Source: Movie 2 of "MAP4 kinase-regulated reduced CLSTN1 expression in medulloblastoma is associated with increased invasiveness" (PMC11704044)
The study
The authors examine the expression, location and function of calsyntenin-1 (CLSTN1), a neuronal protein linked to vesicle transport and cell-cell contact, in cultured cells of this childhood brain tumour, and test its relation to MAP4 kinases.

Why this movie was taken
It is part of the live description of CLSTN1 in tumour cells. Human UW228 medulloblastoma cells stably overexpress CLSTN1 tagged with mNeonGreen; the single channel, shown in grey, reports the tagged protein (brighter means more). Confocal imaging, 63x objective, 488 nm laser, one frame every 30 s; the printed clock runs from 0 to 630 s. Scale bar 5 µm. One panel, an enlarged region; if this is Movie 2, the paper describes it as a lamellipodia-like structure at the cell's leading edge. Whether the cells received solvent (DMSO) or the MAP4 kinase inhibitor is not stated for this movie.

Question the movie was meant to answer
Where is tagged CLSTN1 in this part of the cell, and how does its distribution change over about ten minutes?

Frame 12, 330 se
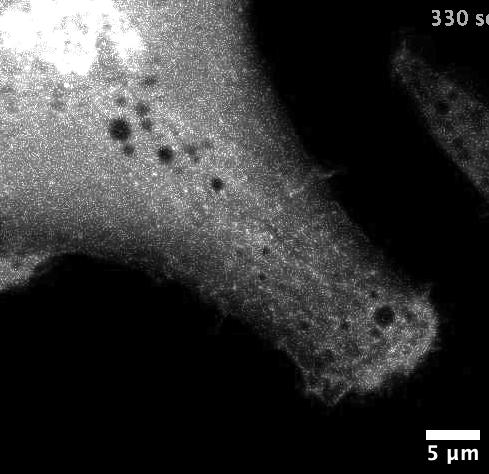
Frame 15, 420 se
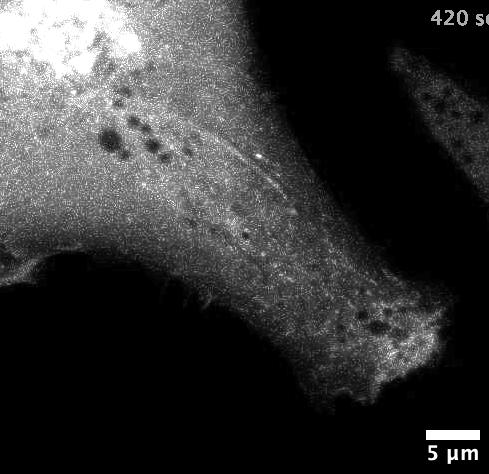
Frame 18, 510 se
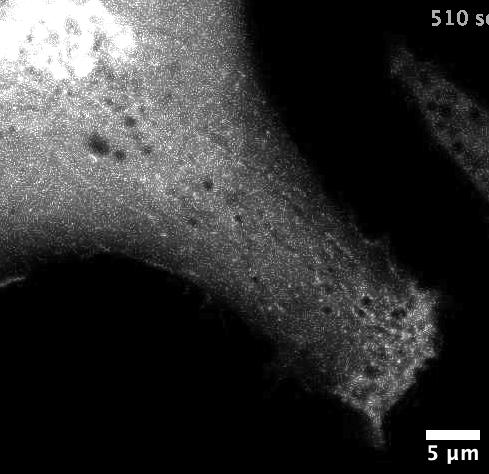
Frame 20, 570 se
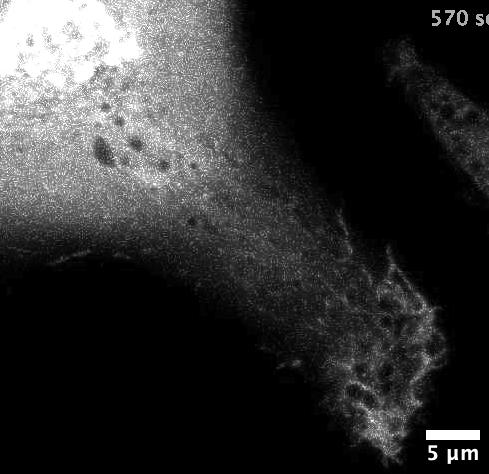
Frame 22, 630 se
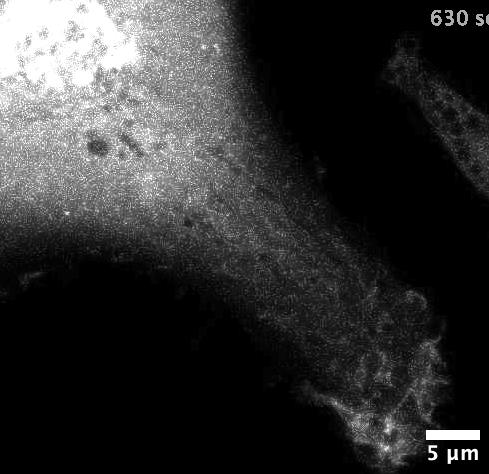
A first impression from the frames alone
A CLSTN1 filament travels tipward as a unit, and a flank fold later lies just beyond where it was heading. Seen: a filament about 10 µm long is absent at 390 s and present at 420 s. At 450 s both ends lie roughly 7-8 µm nearer the tip. At 480 s a shorter, fainter piece lies farther out still, with the rear end advancing more than the front. At 510 s it is nearly gone, and at 540 s a bright fold runs along the same flank, partly overlapping and just tipward of the last filament position. Inference: this is either a membrane tubule pulled out by kinesin (CLSTN1 binds kinesin-1 in neurons) that stalls or is absorbed near the tip, or a ridge of upper membrane sliding forward that becomes the flank ruffle. Displacement of the whole structure, including its rear end, suggests a detached long carrier more than a tubule still anchored at the Golgi. Filament and fold may be unrelated.

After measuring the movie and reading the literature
Tipward-moving CLSTN1 filament, already shown by the authors
In one tumour cell a thin thread of tagged CLSTN1 moves towards the cell tip, as the authors already show, and the bright edge fold seen afterwards is probably a separate structure that appears when the imaging changes.

Three things cannot be tested here. With one frame every 30 s the filament's identity from frame to frame is unproven; without a z-stack its depth is unknown; and without markers neither a microtubule nor a motor is shown. What follows concerns one filament and one fold in one cell.

The thin CLSTN1 line is real. It is absent at 390 s, stands out at 420-480 s and fades by 510 s. Along the flank it occupies 4.7-11.5, 8.1-17.2 and 15.0-20.3 µm in successive frames, then a remnant at 16.8-20.2 µm. Neighbouring vacuoles and cytoplasm shift by at most about 0.4 µm, so drift is not the cause. Its rear leaves the starting place, but the two ends move unequally, it has a side branch, and the texture match between frames is weak. A single carrier and a short train on one track both fit.

The same kind of measurement in another cell, MOESM6, recovers a clear case: 12.5-21.2, 13.4-31.4, 20.6-38.4 and 37.0-51.6 µm from 180 to 270 s. Another filament there keeps its rear almost still from 540 to 630 s, so detachment is not general. MOESM7, a further cell, shows a similar line by eye. That makes 2 of 5 other movies.

The fold does not look like the end of this story. Between 510 and 540 s shaft and tip dim by more than a quarter and the saturated Golgi area grows; a faint piece of line stays inside the fold, and an edge veil is there beforehand. Saturation and texture also step at that time in MOESM1, but not in MOESM5, 6 or 7. Against a simple reading, MOESM1 mean signal does not change, both movies also step at 30-60 s, and I could not prove by template matching that they show one cell. A focal or acquisition change is therefore likely but inferred, and a genuine unrelated ruffle is possible.

The source paper already shows the filament. Fig. 4A box d appears to be frame 15, Fig. 4B follows outward passages including the rear, and the text reports anterograde movement and suggests plus-end transport. Long Rab6 tubules leaving the Golgi are known in infected HeLa cells, and calsyntenin-1 binding to kinesin light chain is known. Only the coincidence with the fold is left as new, from one event and disfavoured. The finding is ordinary.

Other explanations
1) Several successive carriers on one track instead of one unit (variant of the above): about 0.35. For: side branch, changing length, unequal end displacement, weak correlation. Against: nothing on the path before 420 s and an ordered advance. Untestable at 30 s.
2) Upper-membrane ridge sliding forward: about 0.12. For: single plane, close to the flank. Against: filament starts near the Golgi side, lies inside the outline, resembles perinuclear filaments in MOESM6 and MOESM7. Needs z-stack.
3) Static sloping fibre scanned by focal drift: about 0.08. Against: shaft signal 85.9, 86.8, 88.6 at 420-480 s and still vacuoles. 
4) Filament becomes or feeds the fold: about 0.05. For: same flank, timing. Against: faint line remains inside the fold, edge veil precedes it, image step at the same frame. 
5) Fold is a genuine new ruffle unrelated to focus: possible within 'separate'; the image step does not exclude it.

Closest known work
PMC11704044 (source, opened): nearest; shows apparently this filament (Fig. 4A d) and whole filaments moving outwards (Fig. 4B). Left as new: only the temporal coincidence with the fold, which the pixels argue against. PMC4345966 (opened, passages): long GFP-Rab6 tubules from the Golgi towards the periphery and Rab6 at cell tips in HSV1-infected HeLa cells; different marker and infection. PMC3414480 (opened, passages): calsyntenin-1/alcadein-alpha binds kinesin light chain and goes to the periphery; no tubule imaging found. PMC6605799 (opened, passages): post-Golgi carriers use microtubules to reach secretion hotspots. PMC5397401 (opened, only reference list matched). PMC7710357, PMC6896704: search openings only, not opened.

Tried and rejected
Drift: rejected. Noise line: rejected. Rigid translation of one unit: not established. First MOESM6 kymograph failed as a positive control because the path missed the filaments; the corrected path recovered them. Template matching to prove MOESM1 is the same cell: inconclusive (scores 0.29-0.72, scattered offsets). Step at 510-540 s as unique: not so, saturation and texture change more at 30-60 s, and MOESM3 has a small mean decrease at 510-540 s (-1.8, z -2.1). Fig. 4A d to frame 15 is a match by eye.

